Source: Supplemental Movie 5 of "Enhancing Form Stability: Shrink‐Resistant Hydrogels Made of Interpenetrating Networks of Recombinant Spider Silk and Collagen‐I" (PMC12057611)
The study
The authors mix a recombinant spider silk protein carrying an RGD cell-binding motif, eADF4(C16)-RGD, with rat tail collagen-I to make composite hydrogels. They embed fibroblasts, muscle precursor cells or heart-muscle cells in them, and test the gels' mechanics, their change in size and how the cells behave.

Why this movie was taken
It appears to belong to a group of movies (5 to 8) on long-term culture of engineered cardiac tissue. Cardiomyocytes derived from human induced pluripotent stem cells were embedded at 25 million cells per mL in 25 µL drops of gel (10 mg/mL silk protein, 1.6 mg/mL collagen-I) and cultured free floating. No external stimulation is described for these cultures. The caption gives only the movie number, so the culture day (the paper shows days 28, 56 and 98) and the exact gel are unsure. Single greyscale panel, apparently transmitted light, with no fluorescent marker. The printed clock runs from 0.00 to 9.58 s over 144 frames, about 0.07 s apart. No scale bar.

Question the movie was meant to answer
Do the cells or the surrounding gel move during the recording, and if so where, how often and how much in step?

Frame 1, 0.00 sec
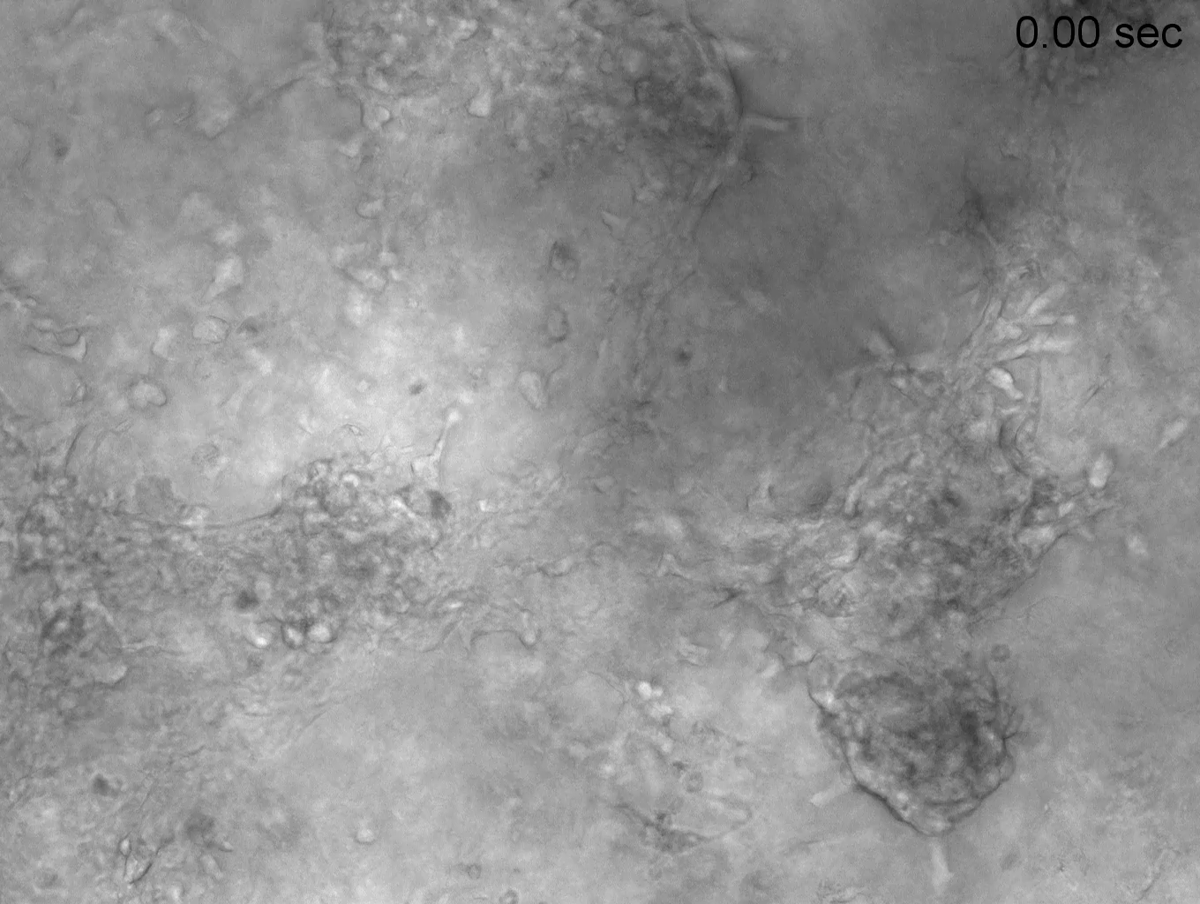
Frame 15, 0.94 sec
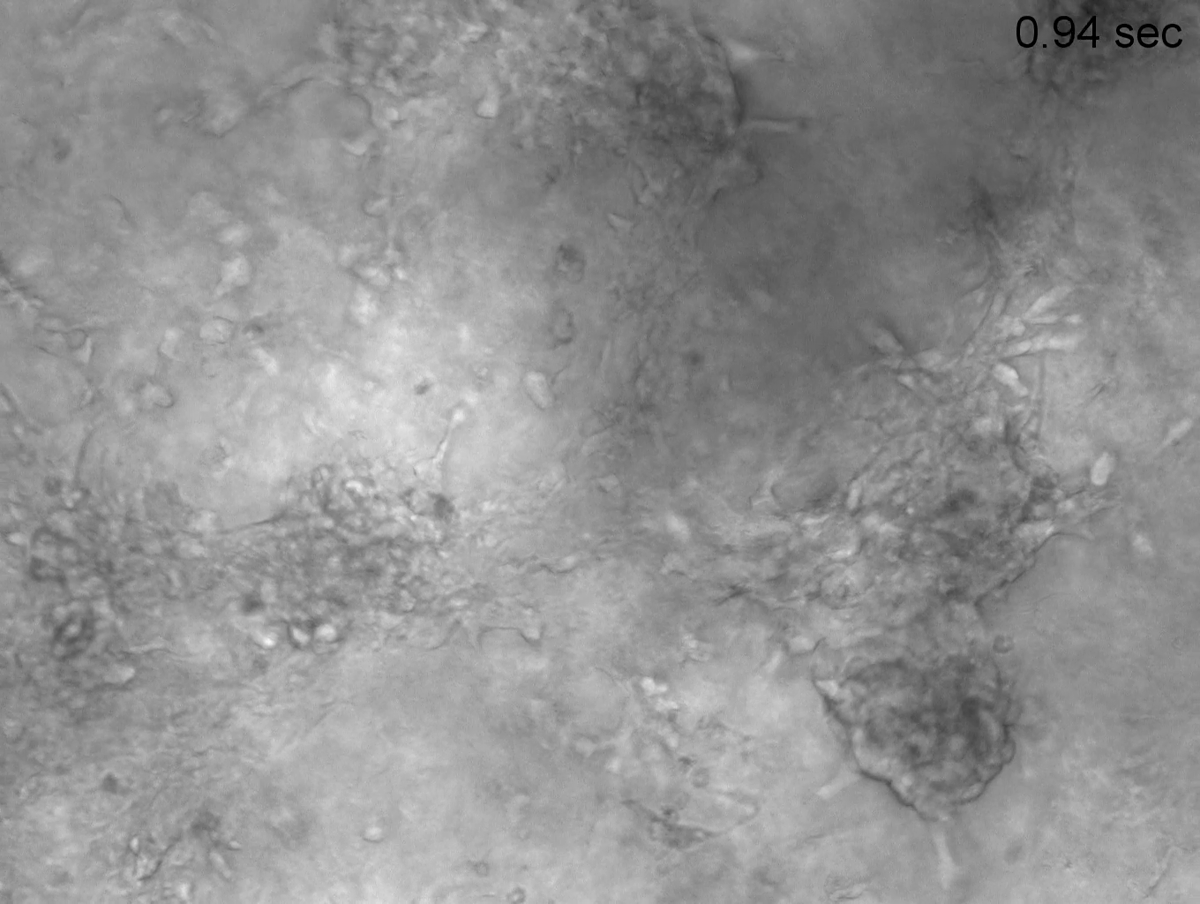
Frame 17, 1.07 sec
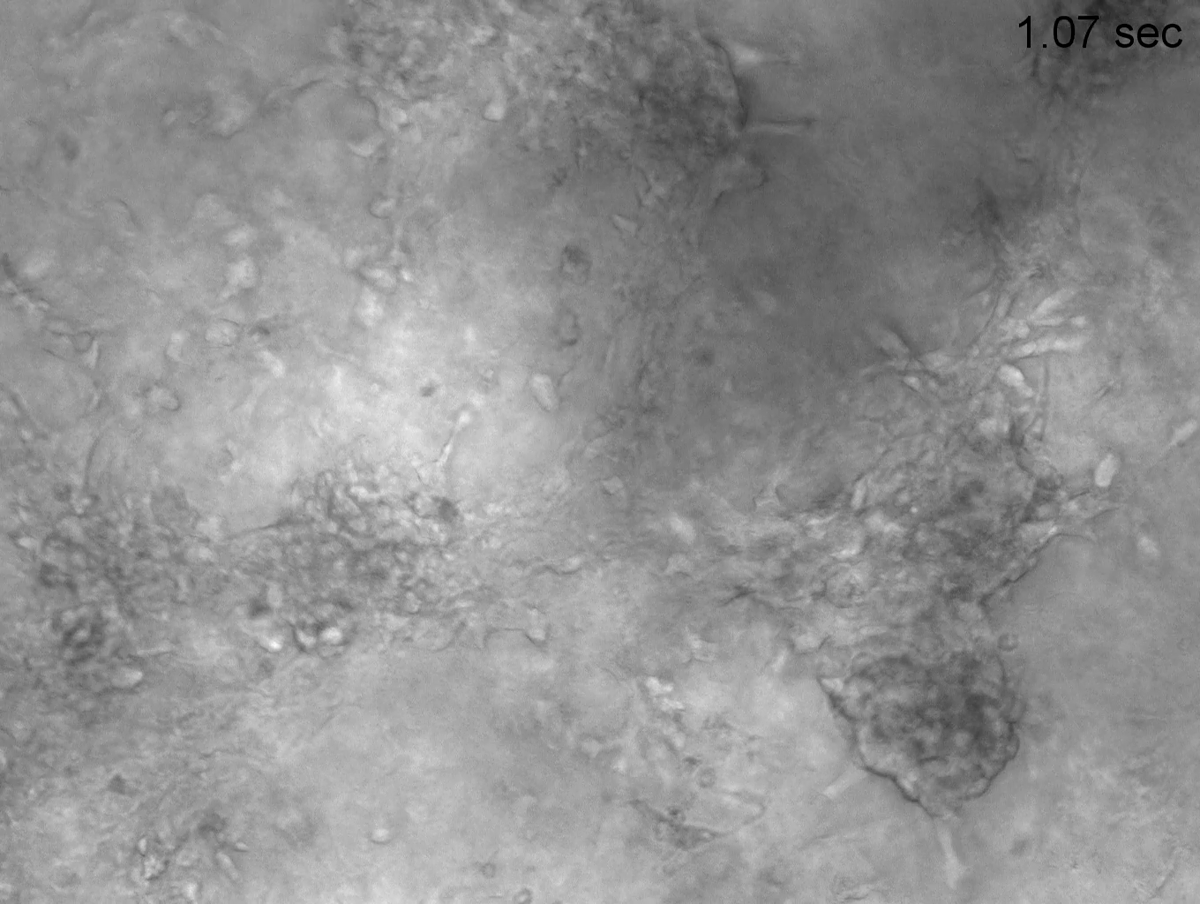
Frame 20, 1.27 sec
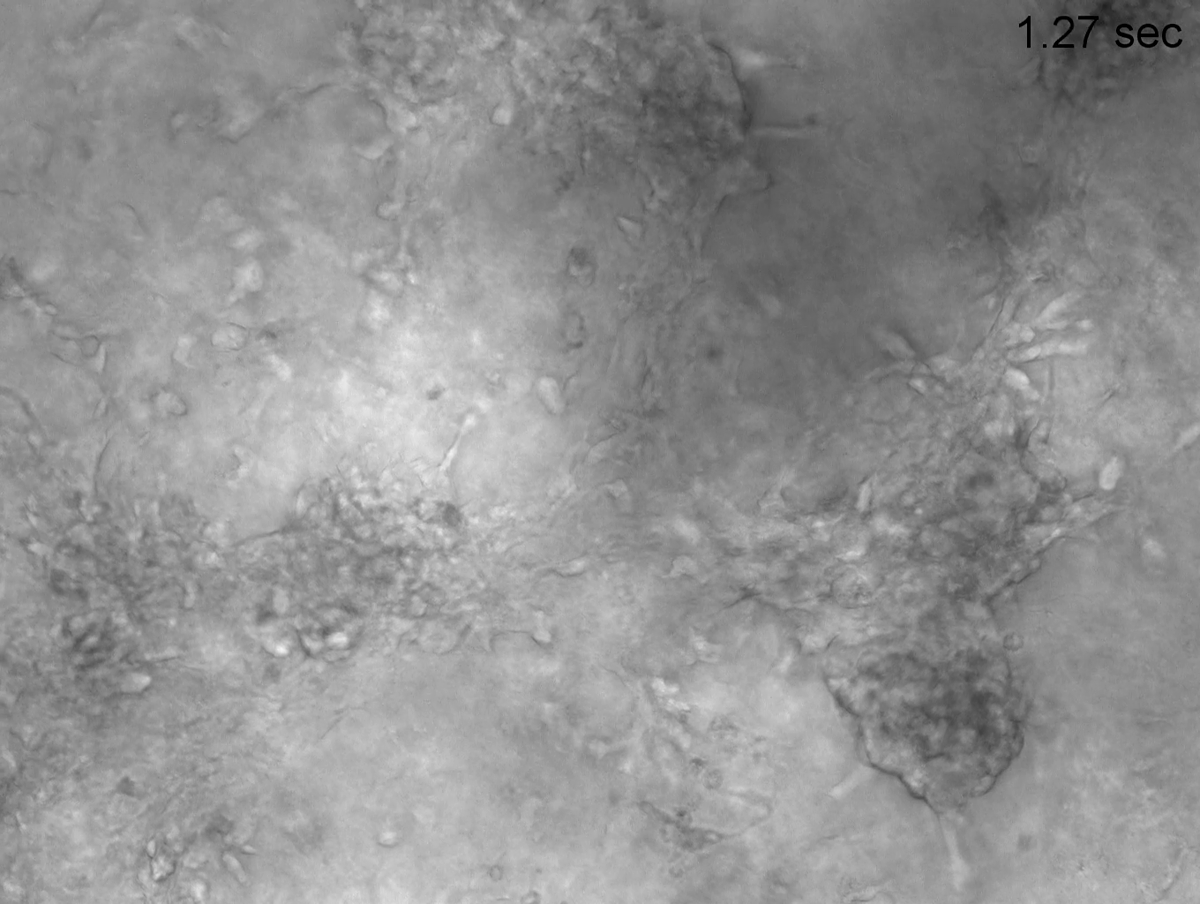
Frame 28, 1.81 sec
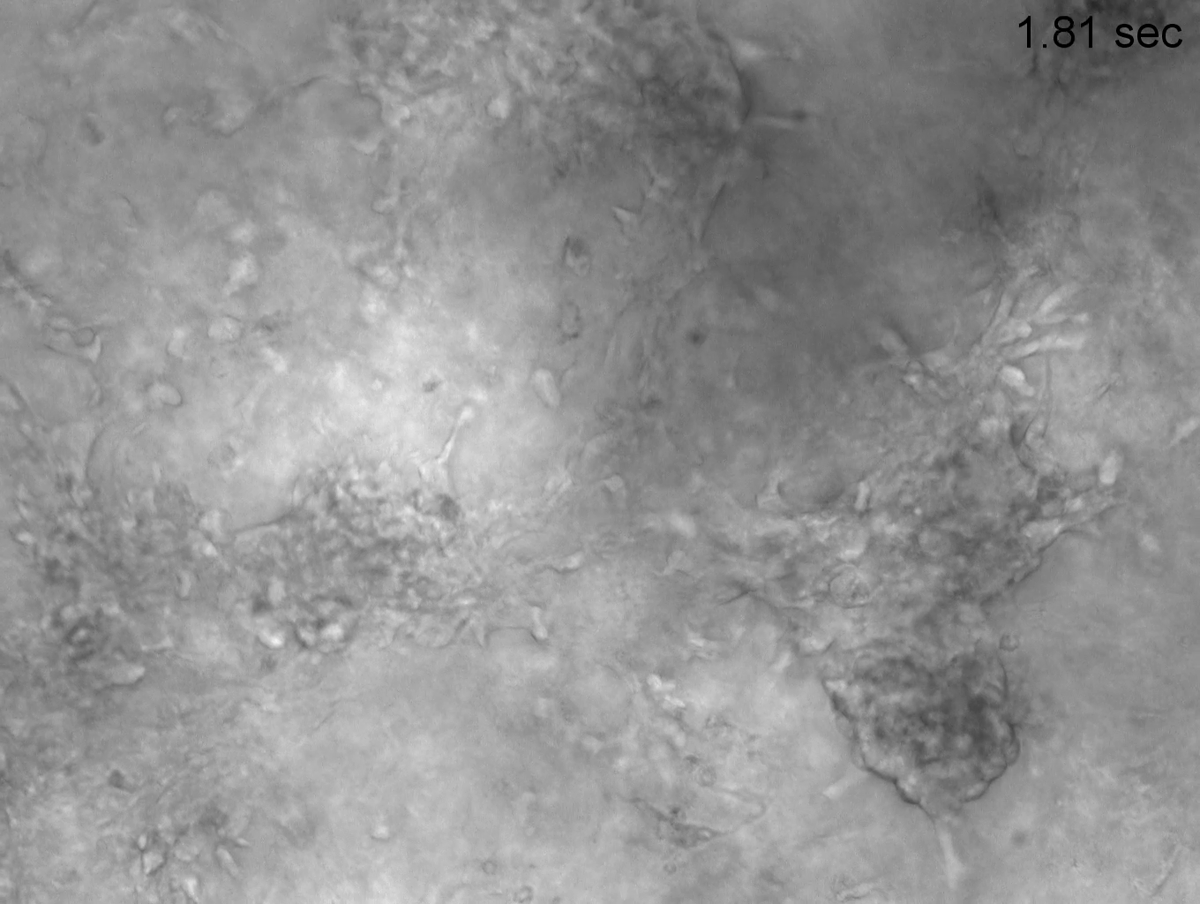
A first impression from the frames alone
A small dark body ratchets forward with each beat while embedded cells return. Seen in frames: cells in the gel come back to within a few hundredths of a cell width, yet this body ends about half a cell width from its start, displaced a little more after each contraction. Inference: it is not bound to the elastic network. It may be a loose dead cell or particle in a pore or surface fluid, or a migrating cell that is pushed along. If fluid moves it, the beating tissue produces net, not just back-and-forth, flow, which could aid transport in thick constructs.

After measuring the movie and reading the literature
Loose specks shift stepwise beside beating heart gel
In one movie of a gel of beating human heart-muscle cells, almost everything springs back after each beat, but two tracked dark objects rest in a new place after each of the beats that could be tested, probably because they are loosely held debris or cells carried by the moving tissue; whether liquid is pumped was not measured.

What causes the movement could not be tested: these files hold no tracer beads, no depth, no blocked beating and only three beats. What can be said is where things rest after each beat.

The observation is real. Patches of cells and gel return to within a few tenths of a pixel of where they began. One small dark body between the clusters does not. Relative to its neighbours it sits about 8 px further along after the first beat, another 8 px after the second, and about 21 px from its start at the end, roughly half a cell width by eye; between beats it moves 1.1 to 1.5 px. Only the first two steps are bounded by rest on both sides.

It is not alone. Aligned frames from the same point of the beat cancel almost everywhere, leaving five objects. Of three tracked, two step clearly with the beat, by 8 px per beat and by 8 and 14 px. The third, at the far left, moves as much between beats (3.1-3.7 px) as across them (1.2 and 4.4 px) and fails. Among sixty automatically chosen controls, typical steps were below 1 px; the one large outlier was the second body, found blind, and four others read 2.2-3.8 px, probably tracker slip.

The inference that the body is not firmly bound to the elastic network is supported, not proved: it swings up to 33 px when tissue swings 10-20 px, and at a different time. The inference that beating pumps fluid is untested. The two bodies step in different directions, and strands near the second body and on bodies in sister movies allow a slipping tether.

One of four sister movies repeats it: in Movie 8 a rounded cell at the gel edge rests 5 and then 8 px away while nearby tissue returns. Movie 6 is equivocal, with little change over three beats and a later shift. Movie 7 gives no support, its body returning with the tissue until the tracker failed. Movie 4 is fluorescence.

Oscillating soft boundaries are known to move nearby fluid; the nearest paper opened shows Hydra contractions shedding their fluid layer. The tissue path is a loop, but a narrow one, so that support is weak. The source paper uses the movies as evidence of beating, and Figure 6D-F shows only bulk motion; part of its supplement was not read.

Overall: a true, modest observation, most likely loosely held debris or cells carried along.

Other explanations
1. Tethered body or strand slipping, unfolding or rotating, without net fluid flow: about 25%. For: strands near body 2 and tails in Movies 6 and 7; differing step directions. Against: no strand visible on body 1.
2. Migrating cell: about 2%. Against: half a cell width in under 10 s, with plateaus; cell migration is far slower (established knowledge).
3. Steady drift or background convection: about 3% for bodies 1 and 2. Against: 1.0-1.6 px inside plateaus versus 8-14 px per beat. It is not excluded for body 3.
4. Artefact (stage drift, focus, tracking error, unequal beat phase): about 2% for body 1. Against: tissue returns to sub-pixel, two trackers agree, the difference map isolates the objects.
5. Creep of the gel, or tissue at another depth moving differently: about 3%. Against: neighbouring gel features return and steps do not shrink.

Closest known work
Nearest opened: PMC10396340 (Hydra body-wall contractions, eLife 2023; passages read). Same: intermittent contraction of soft tissue moves adjacent fluid and sheds its boundary layer, shown with dye and particle image velocimetry. Differs: a living polyp, real tracers, measured flow. Left as new here: two objects in one beating cardiac gel, and one edge cell in another movie, that rest further along after each tested beat; no flow measured.
Not opened, abstracts only: PMC6242982 (perivascular pumping; particle tracking shows pulsatile cardiac-driven flow with net flow); PMC13641946 (steady streaming and Stokes drift from brain pulsations, model); PMC6895104 (image correlation of beating cardiomyocyte tissue).
Seven searches found no report of loose bodies ratcheting in engineered cardiac gel; a title and abstract search is weak evidence of absence.

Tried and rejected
Field drift or splice (tissue returns). Tracking error for body 1 (two trackers agree). A single odd particle (difference map found others). Uniform one-way flow (directions differ). Body 3 as a stepping body (fails against its own plateau movement). Movie 7 as a repeat (returns with tissue, then tracker score 0.2). The object at (123,360) in Movie 8: no distinct body seen. One tracking run gave no output and was repeated as a check.

